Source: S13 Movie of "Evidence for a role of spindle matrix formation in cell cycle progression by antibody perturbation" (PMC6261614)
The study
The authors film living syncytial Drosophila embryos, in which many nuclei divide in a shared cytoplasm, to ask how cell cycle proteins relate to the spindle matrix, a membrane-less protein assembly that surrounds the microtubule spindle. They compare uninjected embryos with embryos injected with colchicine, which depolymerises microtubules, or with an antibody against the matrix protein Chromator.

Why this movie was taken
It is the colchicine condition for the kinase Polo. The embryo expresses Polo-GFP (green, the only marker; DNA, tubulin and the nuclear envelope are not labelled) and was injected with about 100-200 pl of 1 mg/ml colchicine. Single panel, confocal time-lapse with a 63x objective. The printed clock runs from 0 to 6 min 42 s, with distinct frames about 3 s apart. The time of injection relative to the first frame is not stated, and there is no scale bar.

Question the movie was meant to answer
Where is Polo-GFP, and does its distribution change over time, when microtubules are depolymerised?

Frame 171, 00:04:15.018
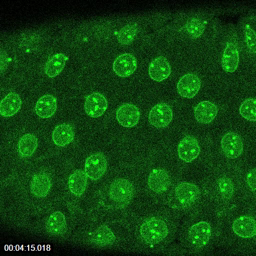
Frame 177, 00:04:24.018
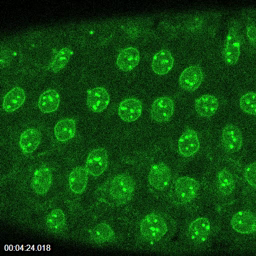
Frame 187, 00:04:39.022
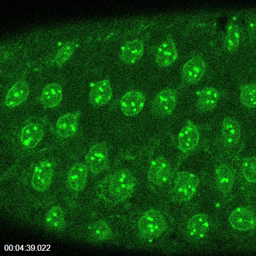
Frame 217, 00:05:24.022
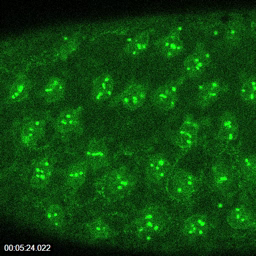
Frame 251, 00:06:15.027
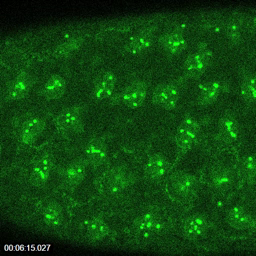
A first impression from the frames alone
A faint Polo-GFP strand bridges two neighbouring nuclei as their envelopes open. Seen: from about 4:24 a diffuse band richer in Polo than the cytoplasm appears between two nuclei. It is clear by 4:39 and still faintly present at about 6:18 to 6:30. At least one of the nuclei tapers into it. Inference: it runs along the line joining the nuclei, whereas a simple bud or furrow border between neighbours should cross that line. It could be leaked nuclear or matrix material drawn along residual microtubules, shared ER or envelope membrane, or a bud border seen obliquely. The notes do not describe it. A microtubule-independent link between adjacent spindle-matrix regions would be new, but the signal is weak and comes from one pair.

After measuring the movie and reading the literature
Apparent bridge between nuclei is likely a patch
In one fly embryo treated with a microtubule poison, a faint Polo-rich band does lie between two neighbouring nuclei (one pair of about 50), but other soft patches appear beside nuclei at that stage, three of them with matching timing, so a chance alignment is more likely than a special link.

First, what could not be tested: identity and exchange. This is one GFP channel, with no ER, tubulin, matrix or depth information and no second colchicine Polo movie. Against my own reading, only 3 of 7 comparison patches passed both timing controls.

When a syncytial fly embryo enters mitosis without microtubules, Polo-GFP fills the nuclei, marks rim and kinetochores, and then the rim fades. The first reader saw a faint strand joining two neighbours at that moment and wondered about a link between spindle-matrix regions.

The band is real in 1 pair of about 50. After registering both nuclei and averaging, mid-corridor signal climbs from 67 to 95 grey levels between frames 169-176 and 223-240, with flanks of about 51-67. From frame 197 it has the largest corridor excess of 48-53 pairs (24-30 levels; median slightly below zero).

Its description changes. A weaker patch is already there at frames 135-161, before the rim fades. Later it is a soft patch about 10 px wide on the lower nucleus, with a dip towards the upper one.

Other soft patches appear in the same period. A detector finds 1 for 16 upper-field nuclei in frames 171-180 and 13 for 17 nuclei in 207-240; 9 of 17 nuclei have one nearby, an upper estimate because some hits are nuclear edges or membrane. Three patches that lead to no neighbour rise 31-37 levels (bridge 28) and correlate with the bridge at 0.88-0.95, beyond 95% of control cytoplasm (19 levels; r 0.84). The other four fail one or both controls. About 17% of directions from a nucleus point at a neighbour, so one aligned patch among nine is expected by chance. That the bridge is one of these patches is inferred.

A separate thin beaded line, continuous with an arc round a lower nucleus, is probably a bud border.

Cause is untested. Section area barely changes, which argues against a simple focus change without excluding an out-of-focus centrosome. The nearest paper opened, PMC6932760, reports ER clumping at envelope breakdown under colchicine in these embryos; Polo on clumped ER, or leaked nuclear Polo, would fit.

The Cyclin B colchicine movie gives no bridge in 20-34 pairs. Seven hits in the uninjected Polo movie are spindle poles, single spindles or one touching pair. The source figures show rim, interior, kinetochores and centrosomes only. The observation stands, corrected; a special connection is not supported; interest is low.

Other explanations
1. Out-of-focus centrosome or deeper structure, 20%. For: fainter isolated patches exist and the plane shifts until about fr 165. Against: section area stays 57.7-59.0 thousand px in fr 169-265; patches are about 10 px wide, free centrosomes 3-4 px. Blur could widen them and one plane cannot exclude it.
2. A real microtubule-independent connection between matrix regions, 6%. For: rank 1 of about 50 pairs. Against: 1 pair, a dip on one side, three unpaired patches with matching timing, chance alignment likely, 0 pairs in S6.
3. Residual microtubules, 6%. Nuclei taper to points in S6 too; no centrosome is identified in this corridor and tubulin is not labelled.
4. Bud or furrow border, 3% for this pair: the band is broad, smooth and runs along the axis. A separate thin beaded line (x185,y145 to x172,y165), continuous with an arc round a lower nucleus, probably is a border.
5. Halo overlap, scaling or noise: rejected.

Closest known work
PMC6932760 (opened, passages) is the nearest: in colchicine-injected Drosophila embryos Rtnl1-marked ER disorganises and clumps at envelope breakdown, internuclear ER becomes tubular and perinuclear ER forms large packets. Same drug and stage; an ER marker, not Polo, and no bridge in the passages read. What is left as new: only that Polo-GFP shows soft patches there, in one embryo.
PMC6261614 (opened): source; same movie, not described in the passages read.
PMC5700101 (opened, passages): wild-type Polo-GFP at centrosomes, nuclei, kinetochores, midbody; an NLS mutant lies around the spindle, possibly on membranous structures, without colchicine.
PMC4359736 and PMC10153138 (abstracts only): metaphase furrows and spindle collisions; relevant to borders.

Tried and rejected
Furrow border for the main pair; halo overlap; the thin beaded line as a second bridge. S12 hits viewed: 4 of 7 join the two poles of one spindle, 2 are a spindle pole pointing into the gap, 1 is two spindles touching. Ran survey hits (24 of 108) discarded: nuclei nearly touch and peaks fall on rims. Patch detector in S6 (17 and 11 hits) and S12 (12 hits) discarded: many hits fall on nuclear or spindle edges, so patch absence without colchicine was not established. Tracking patches before about fr 170 fell on passing nuclei. Rim-to-interior ratio did not time envelope opening. Three or more of seven patches failed each timing control.

